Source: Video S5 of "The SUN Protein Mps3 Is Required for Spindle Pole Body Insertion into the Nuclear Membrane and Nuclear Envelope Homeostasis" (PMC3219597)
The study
The authors mutate domains of Mps3, a membrane protein of the spindle pole body and inner nuclear membrane in Saccharomyces cerevisiae, and examine spindle pole body duplication, the nuclear envelope and lipids.

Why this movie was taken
It belongs to a set following nuclei in living cells that express Mps3 or a P-loop point mutant, with or without chemicals that alter membranes. Here GAL-MPS3-G186K cells express the mutant from a galactose-inducible promoter, in medium with 2% raffinose and 2% galactose plus 1.25 µg/ml terbinafine, a sterol synthesis inhibitor. HDEL-dsRed (red) marks the nuclear membrane and ER; Pus1-GFP (green) marks the nucleus. Single panel, confocal; each frame is a maximum projection of 17 planes 0.7 µm apart. The caption gives 23°C. The printed clock runs from 60.00 to 208.35 min, apparently counted from galactose addition; 116 frames, about 1.3 min apart. Scale bar 5 µm.

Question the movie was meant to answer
How do nuclear shape and nuclear division behave over time in cells expressing the mutant in the presence of terbinafine?

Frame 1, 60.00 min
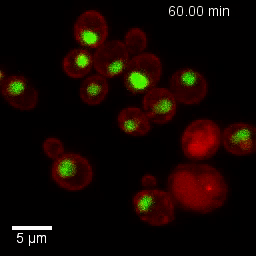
Budding yeast divides its nucleus without dismantling the envelope. Spindle pole bodies embedded in that envelope nucleate the spindle inside the nucleus, and the nucleus must elongate through the bud neck as the spindle lengthens, so division depends on membrane supply and composition. Mps3 sits in the inner nuclear membrane and at the spindle pole body. Here galactose drives the G186K P-loop mutant, while terbinafine blocks squalene epoxidase, and so ergosterol synthesis. The test is whether nuclei keep their shape and divide when both are altered.

After about an hour, presumably with mutant protein already accumulating, most cells still hold one compact, roundish nucleus, filled with Pus1-GFP and lying off-centre, probably pushed aside by the vacuole. One nucleus in the central cluster tapers to one side, too little to call a defect. HDEL-dsRed outlines the cortical ER beneath the plasma membrane; the projection hides most of the nuclear rim. Cells are at different cycle stages: two carry small buds, and the cell with the brightest nucleus appears to carry a larger bud, all without nuclei, as expected before anaphase. Pus1-GFP brightness varies, probably reflecting expression level. Two cells lack Pus1-GFP and are filled with diffuse dsRed signal; they may be dying, or dsRed may have reached a large vacuole, so they cannot report on division.

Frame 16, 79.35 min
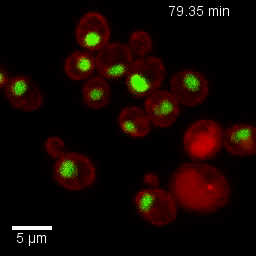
The nuclei do not divide in these 19 minutes, and the cells barely advance through the cycle. Each visible Pus1-GFP-positive cell keeps a single compact nucleus. No nucleus stretches into a bud neck, and the buds still lack Pus1-GFP. The two smaller buds have not clearly enlarged either, so growth itself seems slow or stalled, not just nuclear division. Blocked sterol synthesis could limit membrane for growth, but the mutant protein, the sugar, the cool temperature or imaging stress could also contribute, and this movie alone cannot separate them.

One nucleus in the upper cluster becomes oval within the first few minutes and stays so, lying along the cell edge beside a dark region that is probably the vacuole. It does not point into a bud, so flattening or rotation fits better than anaphase. The tapered nucleus keeps its uneven outline without progressing. Pus1-GFP stays concentrated in the nuclei, so there is no sign of gross envelope rupture.

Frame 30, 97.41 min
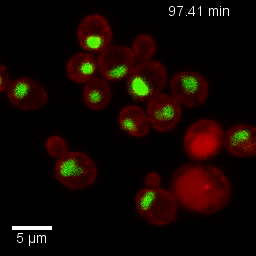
The nuclei still do not divide, but growth is slow rather than fully stalled: the smaller bud looks slightly larger after about 90 min, while the isolated cell's bud stays close to 2.9 µm long. All buds still lack Pus1-GFP. Nuclear shape now changes more than nuclear number.

In the isolated budded mother, the nucleus was nearly round and gradually gains a shoulder that reaches into the mother, away from the bud. The shoulder persists, so it is not flicker, and its direction argues against anaphase elongation. The envelope may be expanding locally; in other work, yeast held in mitosis extend the envelope next to the nucleolus (PMC10298490). Indentation by the vacuole or a turning nucleus could look the same, since the projection hides the rim.

In the smaller-budded cell, the nucleus narrows into a bar beside the probable vacuole, one end near the bud neck. That could be pre-anaphase positioning or simple compression; nothing enters the bud. Pus1-GFP stays nuclear, so the envelopes still keep their contents in.

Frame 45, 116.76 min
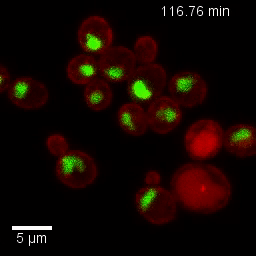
Nuclear division still does not occur, but more nuclei now lose their compact outline. In the isolated budded mother, the shoulder becomes a second lobe: a notch deepens after about 110 min, leaving the nucleus arched around a space without Pus1-GFP. Both lobes stay in the mother and remain joined, so this is not segregation. The notch could be vacuole indentation, extra envelope folding, or both; the projection cannot tell.

The bright nucleus in the cluster turns kidney-shaped, and a neighbour in a smaller cell lengthens into a taper along one side. The topmost nucleus gains a small projection only near the end, so its persistence is untested.

Other changes reverse. The upper oval nucleus rounds up again, and the nucleus in the right-hand cell of the cluster flattens, then recovers. These envelopes therefore remain deformable, which favours rotation or passing compression there. In the smaller-budded cell, the bar still lies near the neck without entering, and neither bud clearly grows.

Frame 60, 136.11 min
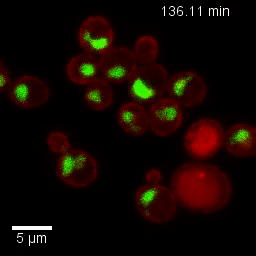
The nuclei still do not divide, but several now extend parts of the envelope away from the main body. The topmost nucleus settles the earlier doubt: its projection persists, lengthens along the cell edge and, from about 124 to 135 min, forms a knob on a narrow stalk before the link broadens again. This cell has no visible bud, so anaphase is unlikely. In the smaller cell below the cluster, the taper becomes a dim, curved extension while the main body rounds up.

These shapes fit extra envelope spreading around the vacuole, though vacuole pressure may help shape them. The dim parts probably hold little nucleoplasm, or include nucleolus that Pus1-GFP labels weakly. The right-hand nucleus of the cluster flattens again and stays tapered, weakening the passing-compression reading, while the bright nucleus straightens and bends again.

In the isolated budded mother, the two lobes persist. From about 131 min faint Pus1-GFP sits at its neck and just inside the bud base in nearly every frame, while the other buds show none. A thin nuclear extension may be starting to enter, but the main mass stays behind.

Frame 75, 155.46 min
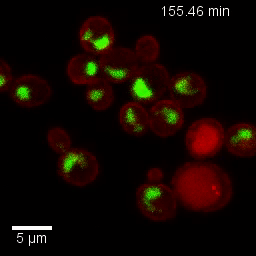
The nuclei still do not complete division, but the shape defect spreads and becomes more elaborate. In the smaller-budded mother, the bar stays near the neck while a dim arm extends from it, and by 155 min the nucleus curls into a C around the probable vacuole. The arm leads away from the bud, which fits envelope extension better than anaphase; in other work, yeast held before anaphase bend envelope projections around the vacuole in this way (PMC9375157). The small cell below the cluster turns its dim extension into a second knob, and the topmost nucleus keeps its knob on a link that thins and thickens. Such persistent lobes suggest excess or poorly restrained envelope, with the vacuole helping to shape it. A cell in the upper cluster flattens its nucleus into a crescent only after about 150 min, so that may still reverse.

The right-hand nucleus of the cluster gathers HDEL-dsRed along its drawn-out side at about 149-153 min, then becomes more compact, so membrane may pile up there.

The isolated cell's bud lengthens to about 3.3 µm. Pus1-GFP now persists from the neck into the bud base, often as a thin hook, so a narrow nuclear extension has probably entered. The main nuclear mass stays in the mother, so segregation has not occurred.

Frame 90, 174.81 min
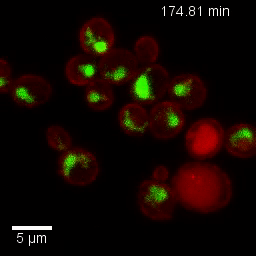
The nuclei still do not divide, and envelope extension now reaches cells that had kept simple nuclei. The isolated oval cell at the left keeps a round nucleus until about 162 min, then stretches it along one edge; the small upper-cluster cell draws its nucleus to a point. Neither has a visible bud, so anaphase is unlikely. The brightest nucleus sends out a thin tip from about 168 min, ending in a small knob that points toward the larger probable bud without entering it. The small lower cell's two lobes merge into a dim arc along its periphery, while the topmost nucleus lengthens its knob into an arm. These arcs fit surplus envelope spreading around the vacuole.

Some shapes remain changeable: the upper crescent partly gathers by 175 min, and the smaller-budded cell's C becomes a compact mass with a dim fringe, though slight cell rotation may contribute.

In the isolated budded cell, Pus1-GFP forms a thin strand about 2 µm long that runs from near the neck well into the growing bud from about 160 min. That makes entry of a narrow nuclear extension likely. The bulk stays lobed in the mother, so this resembles an envelope extension more than segregation, though DNA is unlabelled.

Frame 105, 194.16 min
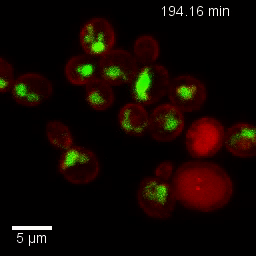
The nuclei still do not divide, while their envelopes keep remodelling, and some extensions prove short-lived. The isolated oval cell pinches its stretched nucleus into two lobes at about 181 min, broadens the link, then narrows it again after 191 min. Without a bud this is not normal anaphase, and the changing link argues against fission. The topmost nucleus keeps its knobbed arm and raises a second projection at about 191-194 min, so one nucleus can extend at several sites. The brightest nucleus draws in its tip toward the larger probable bud and sends a thin arm around the probable vacuole from about 178 to 188 min; the arm is then lost from view as the body straightens, by retraction or rotation. The small upper-cluster cell's pointed tip comes and goes. The right-hand nucleus puts out short tips richer in HDEL-dsRed than the body, clearest at about 184-192 min.

In the isolated budded mother, the arched nucleus gathers toward the neck, perhaps late positioning for mitosis. In its bud, now nearly 4 µm long, the strand gives way from about 183 min to scattered, loop-like Pus1-GFP, with HDEL-dsRed gathering near the base. The extension may be spreading around a bud vacuole. The smaller-budded cell reopens its nucleus into a near-ring, and its bud enlarges slightly but remains empty of Pus1-GFP. Slow growth therefore continues without nuclear segregation.

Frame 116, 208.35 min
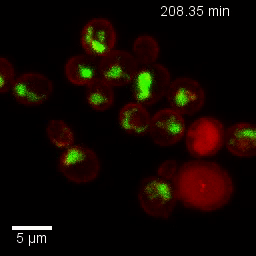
The nuclei reach the end without dividing, and their extensions follow different courses. The topmost nucleus keeps both arms throughout, joined at a bright base, so its second projection was not a brief fold. The small lower cell keeps its dim arc around the probable vacuole, and the left oval cell's second lobe persists as a dim arm. In contrast, the brightest nucleus stays a short bar without regrowing its arm, and the isolated budded mother loses its second lobe by about 202 min, leaving one mass beside the neck. Its bud still holds faint, scattered Pus1-GFP mixed with HDEL-dsRed, so late positioning for mitosis remains possible but segregation does not follow. The smaller bud grows further and stays without Pus1-GFP, as does the larger probable bud.

From about 199 min, the right-hand nucleus of the cluster holds a small side projection rich in HDEL-dsRed and poor in Pus1-GFP, continuing the tips it showed earlier. This supports local membrane accumulation with little nucleoplasm, although overlying ER could look similar in projection.

Over 148 min, envelope remodelling thus continues without visible nuclear division, with the nuclear contents still largely retained. This movie alone cannot separate mutant, terbinafine and imaging effects.

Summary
Budding yeast keeps its nuclear envelope closed through mitosis, so division requires an envelope that can stretch through the bud neck with the spindle. Here cells express Mps3-G186K, an altered inner nuclear membrane and spindle pole body protein, while terbinafine limits ergosterol synthesis. In other work, G186K expression expanded nuclear membrane and halted mitosis (PMC7058695).

At 60 min most nuclei are compact, and they change little by 79 min. The isolated budded mother's nucleus grows a shoulder by 97 min and two joined lobes by 117 min. The topmost nucleus extends a knob by 136 min; by 155-175 min, dim arms and arcs appear in more cells, often around the probable vacuole. Some persist: the topmost nucleus ends with two arms. Others reverse: the brightest nucleus loses its thin arm after 188 min, and the isolated mother regathers its nucleus near the neck by about 202 min. The buds enlarge slowly, the isolated one from about 2.9 to 3.8 µm, but no nucleus divides by 208 min. Pus1-GFP stays largely nuclear, arguing against gross envelope rupture.

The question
The movie answers partly. It shows clearly that nuclei become progressively misshapen: none measured has a strongly indented outline at 60 min, about four in ten do at the end. Shape loss is neither uniform nor always permanent, since the upper-left cluster nucleus stays fairly compact.

No nucleus completes division in 148 min, and the main nuclear mass never enters a bud. The companion movies help. Cells with wild-type MPS3 divide at least three nuclei over the same time, so the culture and imaging do not by themselves prevent division. The mutant without drug shows one division that keeps a thin link, and ends with a similar share of indented nuclei (about 37%), so terbinafine neither clearly worsens nor rescues shape. Wild-type nuclei also deform late (about 29%), so shape alone is not specific to the mutant. Only three cells here are visibly or probably budded and no terbinafine-only movie is available, so a mitotic block, a general cell-cycle delay and a drug effect remain unresolved. Spindles, DNA and spindle pole bodies are unlabelled.

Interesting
1. Cells without visible buds also deform their nuclei (topmost cell, 136-208 min; left oval cell, 175-208 min). Envelope expansion may therefore not require mitotic arrest. Confidence is moderate, since a bud could be hidden in projection. Test by synchronising cells in G1, inducing the mutant, and measuring envelope area with a nuclear pore marker.

2. Many extensions contain little Pus1-GFP, and the right-hand nucleus bears tips rich in HDEL-dsRed (from about 150 min, most stable at 199-208 min). They could be membrane sheets nearly empty of nucleoplasm, or envelope around the nucleolus; in other work, envelope carrying nucleolar DNA bends around the vacuole in cells held before anaphase (PMC9375157). Confidence is moderate for uneven content, low for its identity. Test with nucleolar, pore and vacuole markers, plus electron tomography.

3. The isolated cell's bud gains Pus1-GFP from about 131 min, a strand about 2 µm long from about 160 min, then loop-like signal after 183 min, without receiving the main nuclear mass. The other buds stay dark and the signal is thread-like, which argues against leaked reporter or general bud autofluorescence. A similar strand appears in the wild-type movie, so it need not depend on the mutant or drug. Confidence is moderate to high for a nuclear extension, low for what it carries. Test by imaging histone, tubulin and spindle pole body markers in unprojected stacks, and by bleaching the mother nucleus to test continuity.

